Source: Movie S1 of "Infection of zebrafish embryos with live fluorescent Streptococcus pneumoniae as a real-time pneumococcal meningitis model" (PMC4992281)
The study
The authors inject pneumococci into zebrafish embryos, either into the hindbrain ventricle or into the caudal vein, and use fluorescence imaging to follow the bacteria and the host's phagocytic cells.

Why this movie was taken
To watch the early innate immune response live. A Tg(mpx:GFP)/Tg(mpeg1:mCherry) embryo, 2 days post fertilization, was injected in the hindbrain ventricle with wild-type S. pneumoniae D39, embedded in agarose and kept at 28 °C. Neutrophils are green and macrophages red; no separate colour is given for the bacteria. Dorsal view of the head region, fluorescence stereo microscope, one panel. One image per minute for about 2.5 h, starting 15 min after injection; the printed clock runs from 00:15 to 02:44 (hh:mm). Scale bar 100 µm. The last frame is almost uniformly dark grey, probably a fade-out, possibly of a bright-field view; the file may contain more than one segment or repeated frames.

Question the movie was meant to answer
How do neutrophils and macrophages each behave in the head after bacteria are injected into the hindbrain ventricle, when and where?

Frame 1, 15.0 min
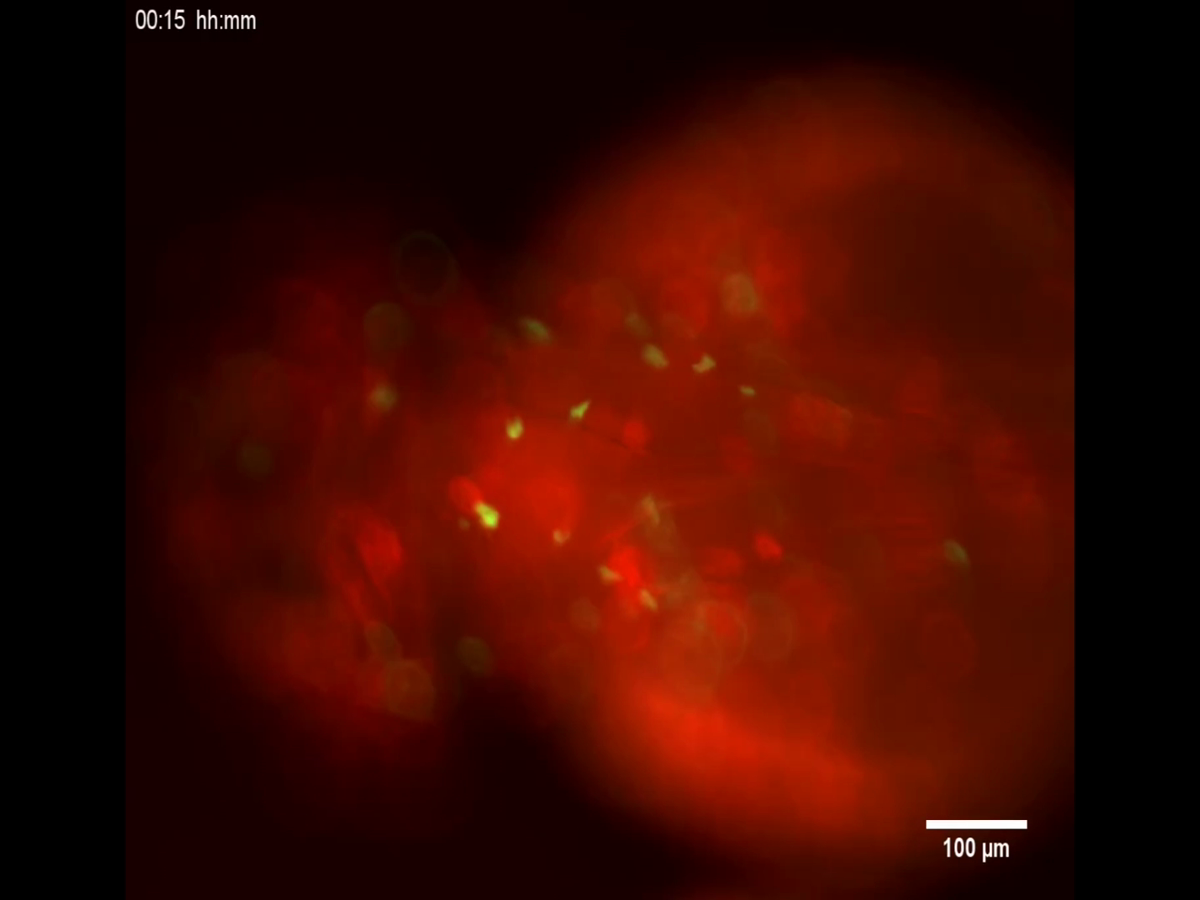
The head of a 2-day-old zebrafish embryo has just received live pneumococci in its hindbrain ventricle, a fluid-filled cavity under a thin roof. At this age adaptive immunity is not yet functional, so defence rests on innate phagocytes: neutrophils, reported by mpx:GFP, and macrophages, reported by mpeg1:mCherry. In other zebrafish infections, macrophages are very efficient at engulfing microbes from body fluids, while neutrophils are better at clearing microbes attached to surfaces [PMC6049935], so a fluid cavity with a wall could engage both. D39 carries a polysaccharide capsule, which in pneumococci increases resistance to phagocytosis [PMC6049935]. The experiment tests which cells reach the bacteria, when, and where they go.

At 15 min, both cell types are already present but dispersed. Roughly a dozen distinct neutrophils, some compact and others elongated or angular as crawling cells are, lie along the head and toward the yolk, with more blurred ones at other depths. Fewer macrophages stand out, because the mCherry channel has a strong diffuse background, probably including yolk autofluorescence. A bright neutrophil abuts a macrophage beside a rounded diffuse glow that may be the ventricle, and two neutrophils flank a macrophage cluster farther back. Such contacts could reflect early recruitment or mere overlap in projection. The bacteria cannot be identified, and a single frame cannot separate resident cells from recruited ones.

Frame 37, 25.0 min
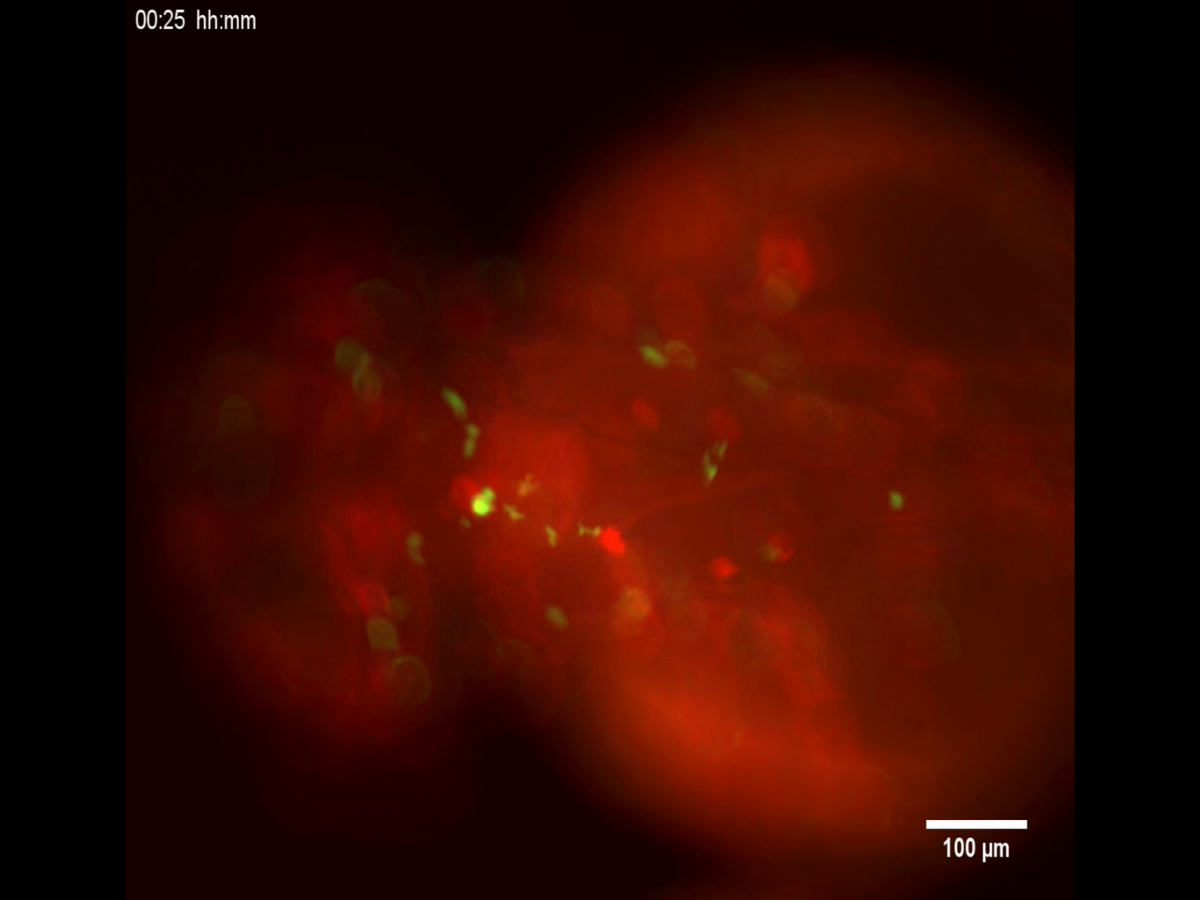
Neutrophils are already patrolling fast while macrophages largely hold their ground, so the two cell types differ within the first half hour. One neutrophil travels about 100 µm inward from the flank over the 10 min, roughly 10 µm/min, and changes shape from angular to stretched as it goes. Such amoeboid crawling is typically driven by actin at the leading edge and contraction at the rear. Another moves faster still: it crosses the diffuse glow that may be the ventricle, covering about 120 µm in 7 min, and reaches the brightest neutrophil by 22 to 23 min, giving that signal a second lobe. Several small, irregular neutrophils now lie between the bright neutrophil and the macrophage behind it. This may be early chemotaxis to bacterial products or needle damage, but other neutrophils skirt the region, so a general convergence is not yet clear.

That macrophage shifts only some 30 µm and looks more compact, while its neutrophil neighbours change repeatedly, so the flanking contacts noted earlier were brief. The brightest neutrophil, by contrast, stays beside its macrophage even as the newcomer joins it, perhaps held there by local signals. Uptake of bacteria cannot be judged.

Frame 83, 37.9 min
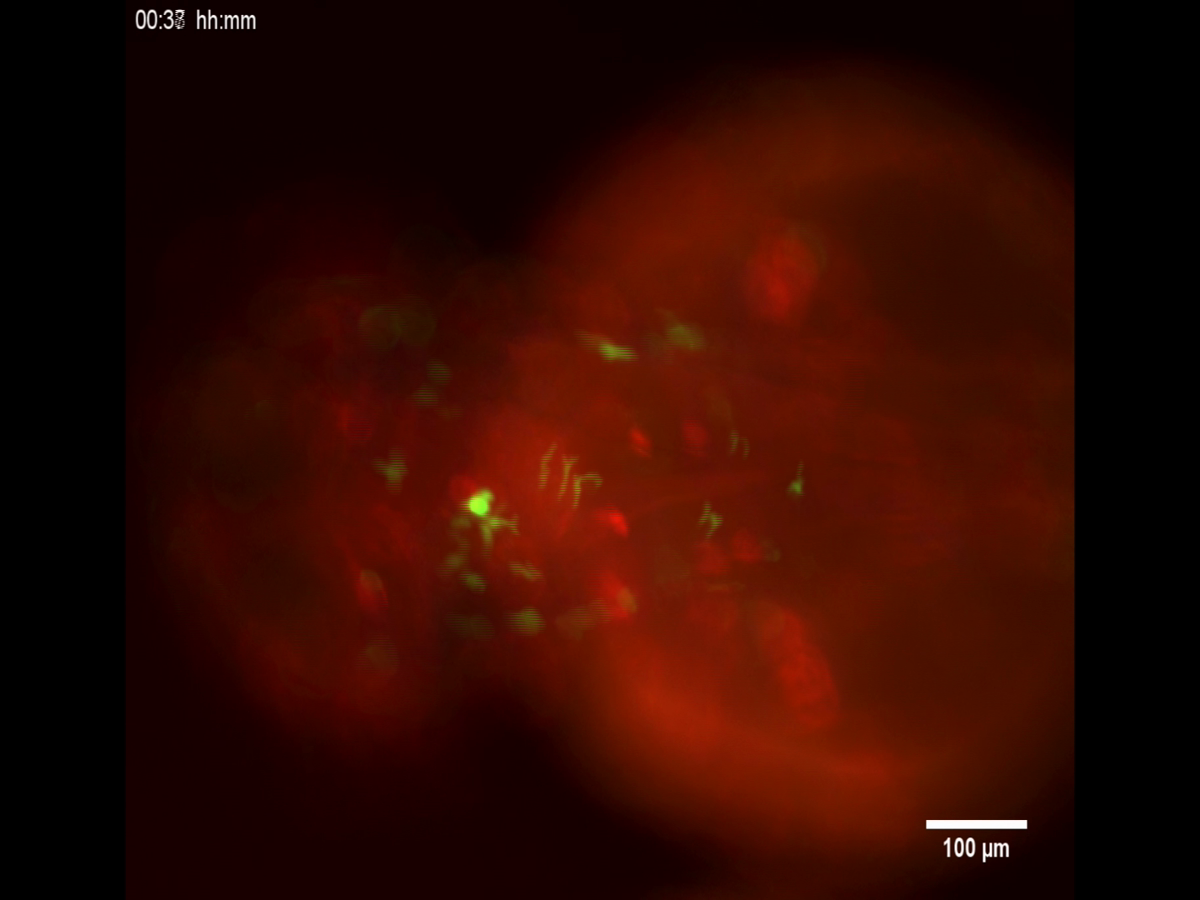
Neutrophils are now gathering at the front of the hindbrain region, strengthening the case for recruitment. Around the brightest neutrophil signal, local company grows from a few cells to a loose group. More neutrophils from the adjoining tissue crawl up to this signal and merge with it in projection around 28 to 29 min, keeping it lobed, so it is probably a small cluster rather than one cell. It stays put, perhaps retained by bacteria or needle damage; in zebrafish wounds, clustering neutrophils make leukotriene B4 that draws in more [PMC7372224].

Farther back, one neutrophil crawls steadily headward, about 100 µm in 13 min (roughly 8 µm/min), as expected for directed migration. Others stretch thinly over or within the presumed ventricle; their paired outlines at the end blend successive time points, so they are not extra cells.

The macrophage behind the glow briefly elongates, then compacts, moving only 20 µm or so. It may be probing locally, but uptake remains unseen.

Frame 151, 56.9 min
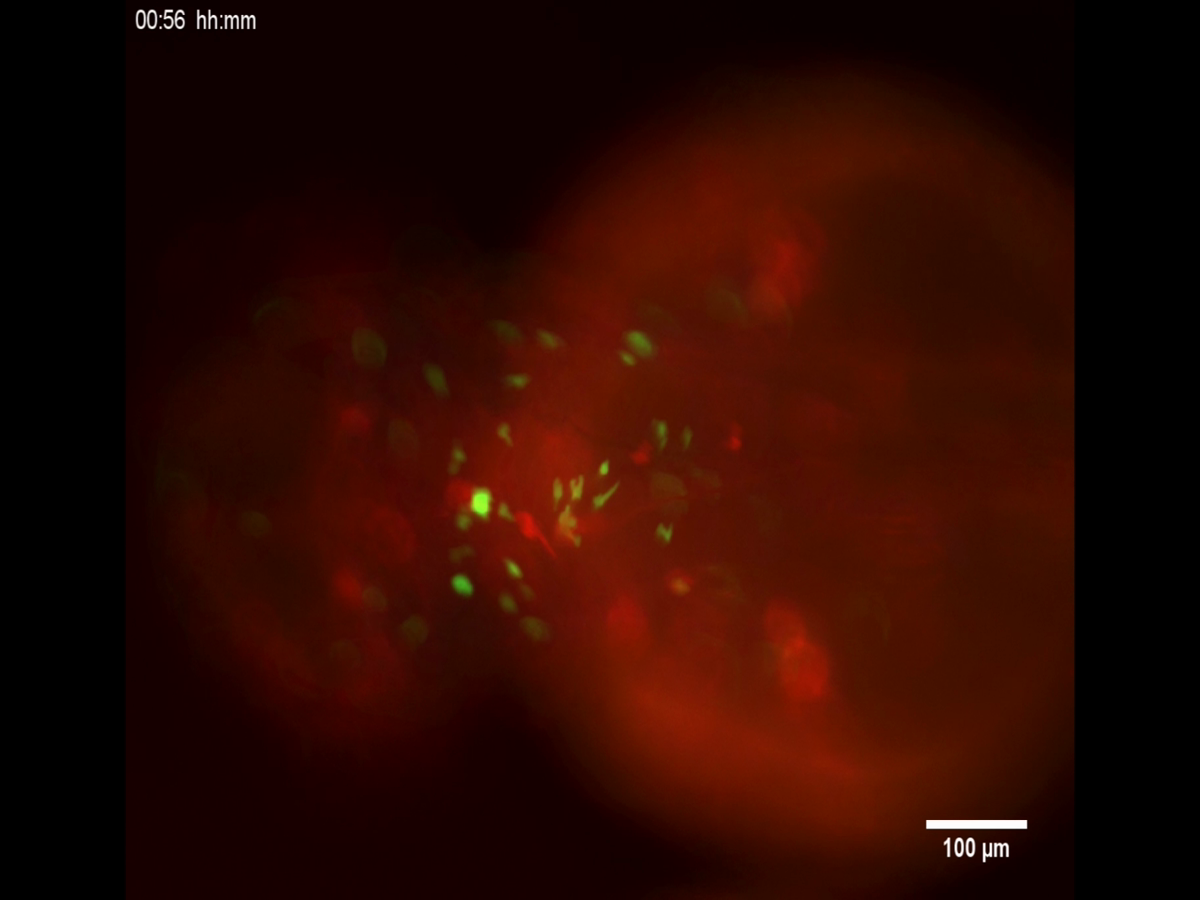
The response now spreads around the presumed ventricle and includes a mobile macrophage, so "macrophages hold their ground" no longer fits every cell. Until about 47 min, a macrophage at the side of the hindbrain stays rounded. It then stretches into a thin spindle and travels roughly 100 µm inward and headward by 57 min, probably the same cell throughout, with its fastest stretch around 50–54 min. Its trailing thread suggests a rear still attached to tissue. This speed rivals the neutrophils', and the change probably reflects chemotactic activation, though the cue is unknown.

More neutrophils come into view around the glow. The loose group at its front thins while slender neutrophils collect at its rear edge, beside the macrophages, by 54–57 min. This looks like recruitment to several sites with exchange between them rather than growth of one stable swarm, although focus and depth affect the count. The brightest neutrophil signal stays put as neighbours come and go. Overlap between the two cell types does not establish contact or bacterial uptake.

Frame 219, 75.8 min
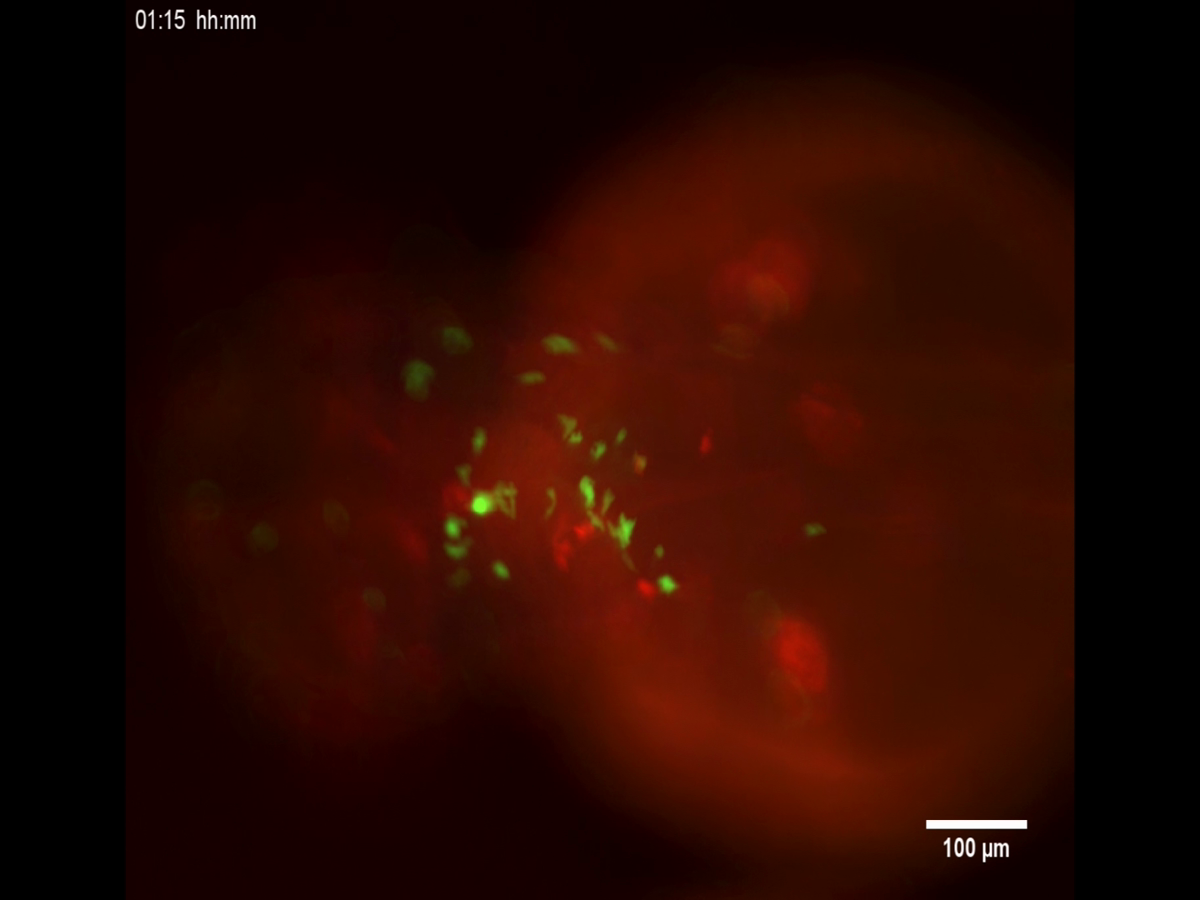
The neutrophil response is now concentrating along the borders of the presumed ventricle. Around 63–66 min, slender, kinked neutrophils lie in an open arc around the glow. From about 69 min, those at its rear edge gather into a dense band that extends obliquely toward one flank, so this rear group now does grow rather than only exchange cells. Their irregular shapes fit active crawling, and they probably follow bacterial products or signals from other phagocytes along the ventricle wall, though focus could contribute. The brightest neutrophil signal remains anchored at the front.

The spindle macrophage ends its headward run near that front group by about 60 min, then turns back. It and a second macrophage become stretched and branched along the glow's side around 66 min, then compact together near the rear band, consistent with local probing; uptake remains unseen. Another macrophage on the flank shifts about 25 µm inward by 66 min, then barely moves while a neutrophil, sharpening as if rising from deeper tissue, stays beside it from 69 min. One neutrophil instead crawls tailward, so convergence is not universal.

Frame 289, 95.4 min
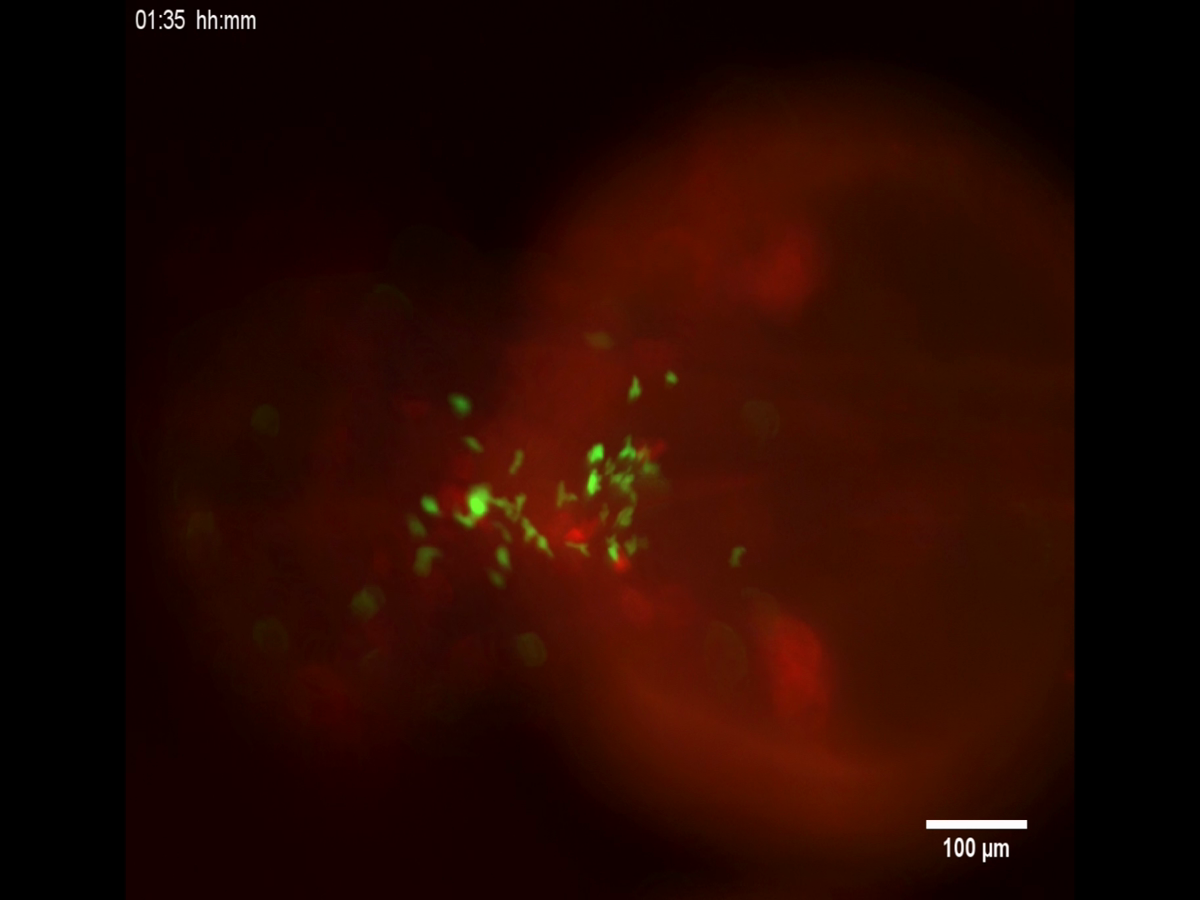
The phagocytes are consolidating around the presumed ventricle, with macrophages now converging as well as neutrophils. The rear neutrophil band breaks into slender cells by 82 min, then regroups as a patch across the rear edge. By 95 min, a string of thin neutrophils along one side links it to the front group. This probably reflects cells following several attractant sources along the ventricle wall, with leukotriene relay possible.

The flank macrophage and its neutrophil move inward together by roughly 35 µm and reach the rear group, so "barely moves" no longer applies. Another macrophage, farther tailward, advances about 50 µm to the same group. The two side macrophages stretch and compact but stay close by, as if locally retained. A lone neutrophil behind now crawls headward at about 4 µm/min; if it is the earlier tailward crawler, it has reversed.

The anchored front signal briefly resolves into two bright bodies near 82 min, supporting a small cluster. Uptake remains unseen.

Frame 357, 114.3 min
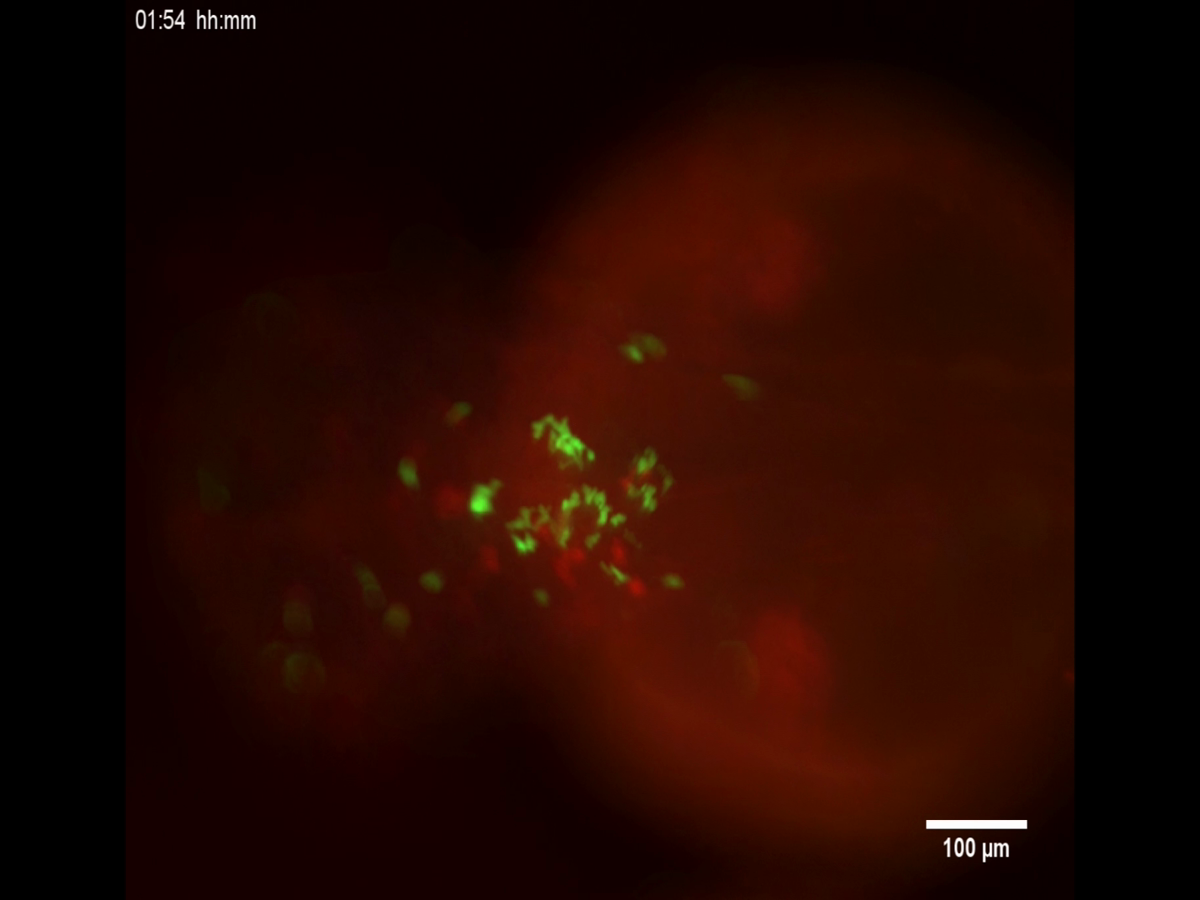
The neutrophils shift from lining the presumed ventricle to forming separate clusters across it, with the main change in the last six minutes or so. By about 98 to 108 min, the rear patch and its link to the front group have loosened into slender cells spread over or within the cavity. Between 108 and 114 min, they regroup into a dense knot on one side, an open ring near the centre and smaller groups at the front and rear. This probably reflects swarm-like aggregation around local targets, such as bacterial clumps or damaged cells, with leukotriene relay possible. Overlap in depth could exaggerate it, and what the ring encloses is unknown.

Macrophages are now recruited as well. One at the front flank stays put until about 107 min, then stretches and crawls some 90 µm toward the crowd by 114 min, roughly 13 µm/min, as fast as many neutrophils. Another comes into focus at the rear flank by 100 min. Several others gather on the side opposite the knot, stretching and compacting, and one remains among the rear neutrophils. The lone neutrophil behind advances roughly 65 µm headward to that macrophage-rich edge. The front signal remains anchored with fewer neighbours.

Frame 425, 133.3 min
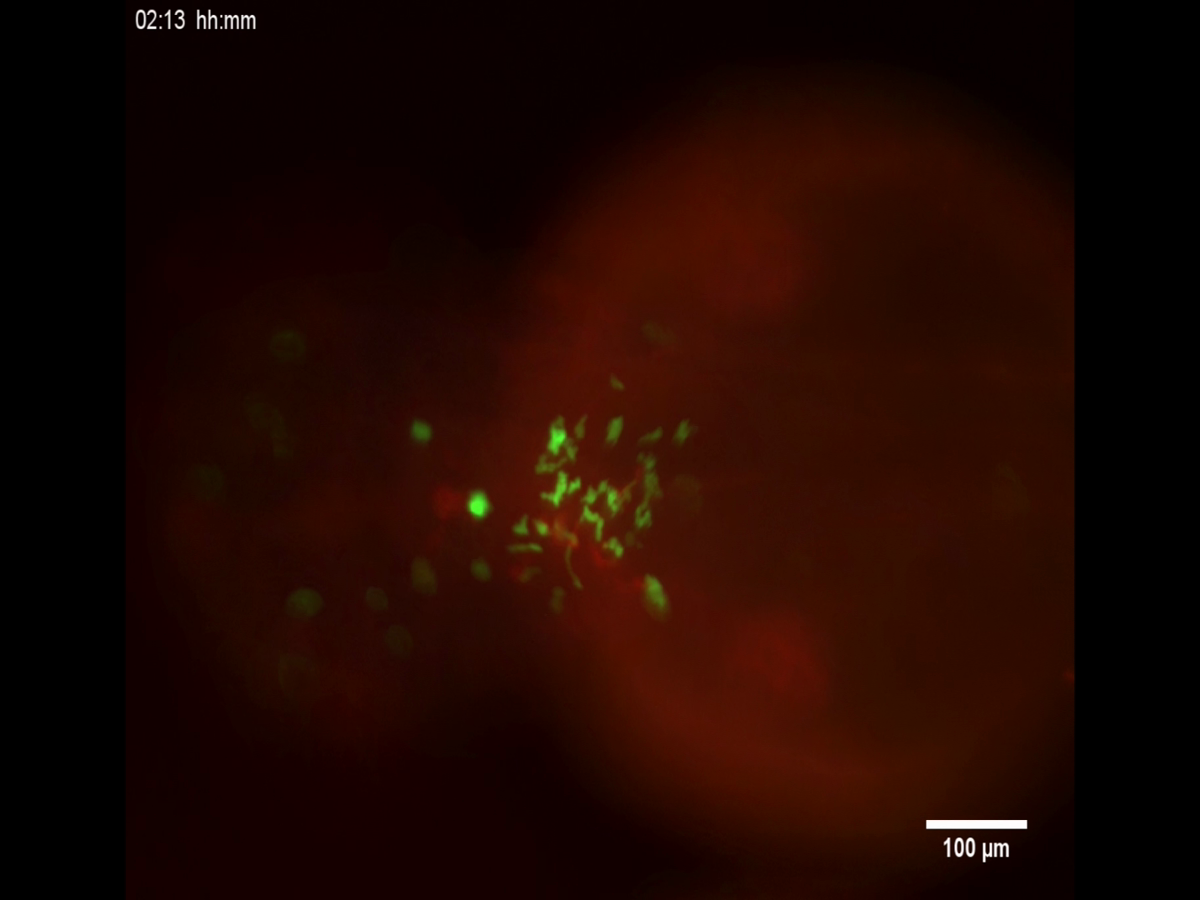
The neutrophil swarms prove transient, as the clusters seen at 114 min break up and reform while both cell types keep arriving. The central ring collapses by 117 min, a compact bright clump stands near its place from about 121 to 128 min, and the side knot lasts until about 127 min. By 130 to 133 min these groups loosen into slender cells across the presumed ventricle. Zebrafish wounds can also show short-lived swarms that form and dissolve repeatedly [PMC8298094]. Cells probably switch between local attractants as each weakens, though clearance of bacteria cannot be inferred.

The macrophage crawling in from the front flank reaches the crowd by about 117 min and joins others there. Around 120 min its outline surrounds a compact neutrophil signal, which could be close contact, engulfment or overlap; by 124 min neutrophils partly ring this macrophage group. By 126 to 133 min the macrophages line up as a row along one side of the crowd.

One neutrophil moves inward about 75 µm from the flank. Another appears to travel roughly 100 µm headward from deeper tissue beside the yolk, sharpening as it meets the lone neutrophil already waiting at the rear edge. A thin curved process carrying both signals at 133 min may be overlap. The anchored front signal is now compact and rounded, leaving open a single arrested neutrophil or a tight cluster.

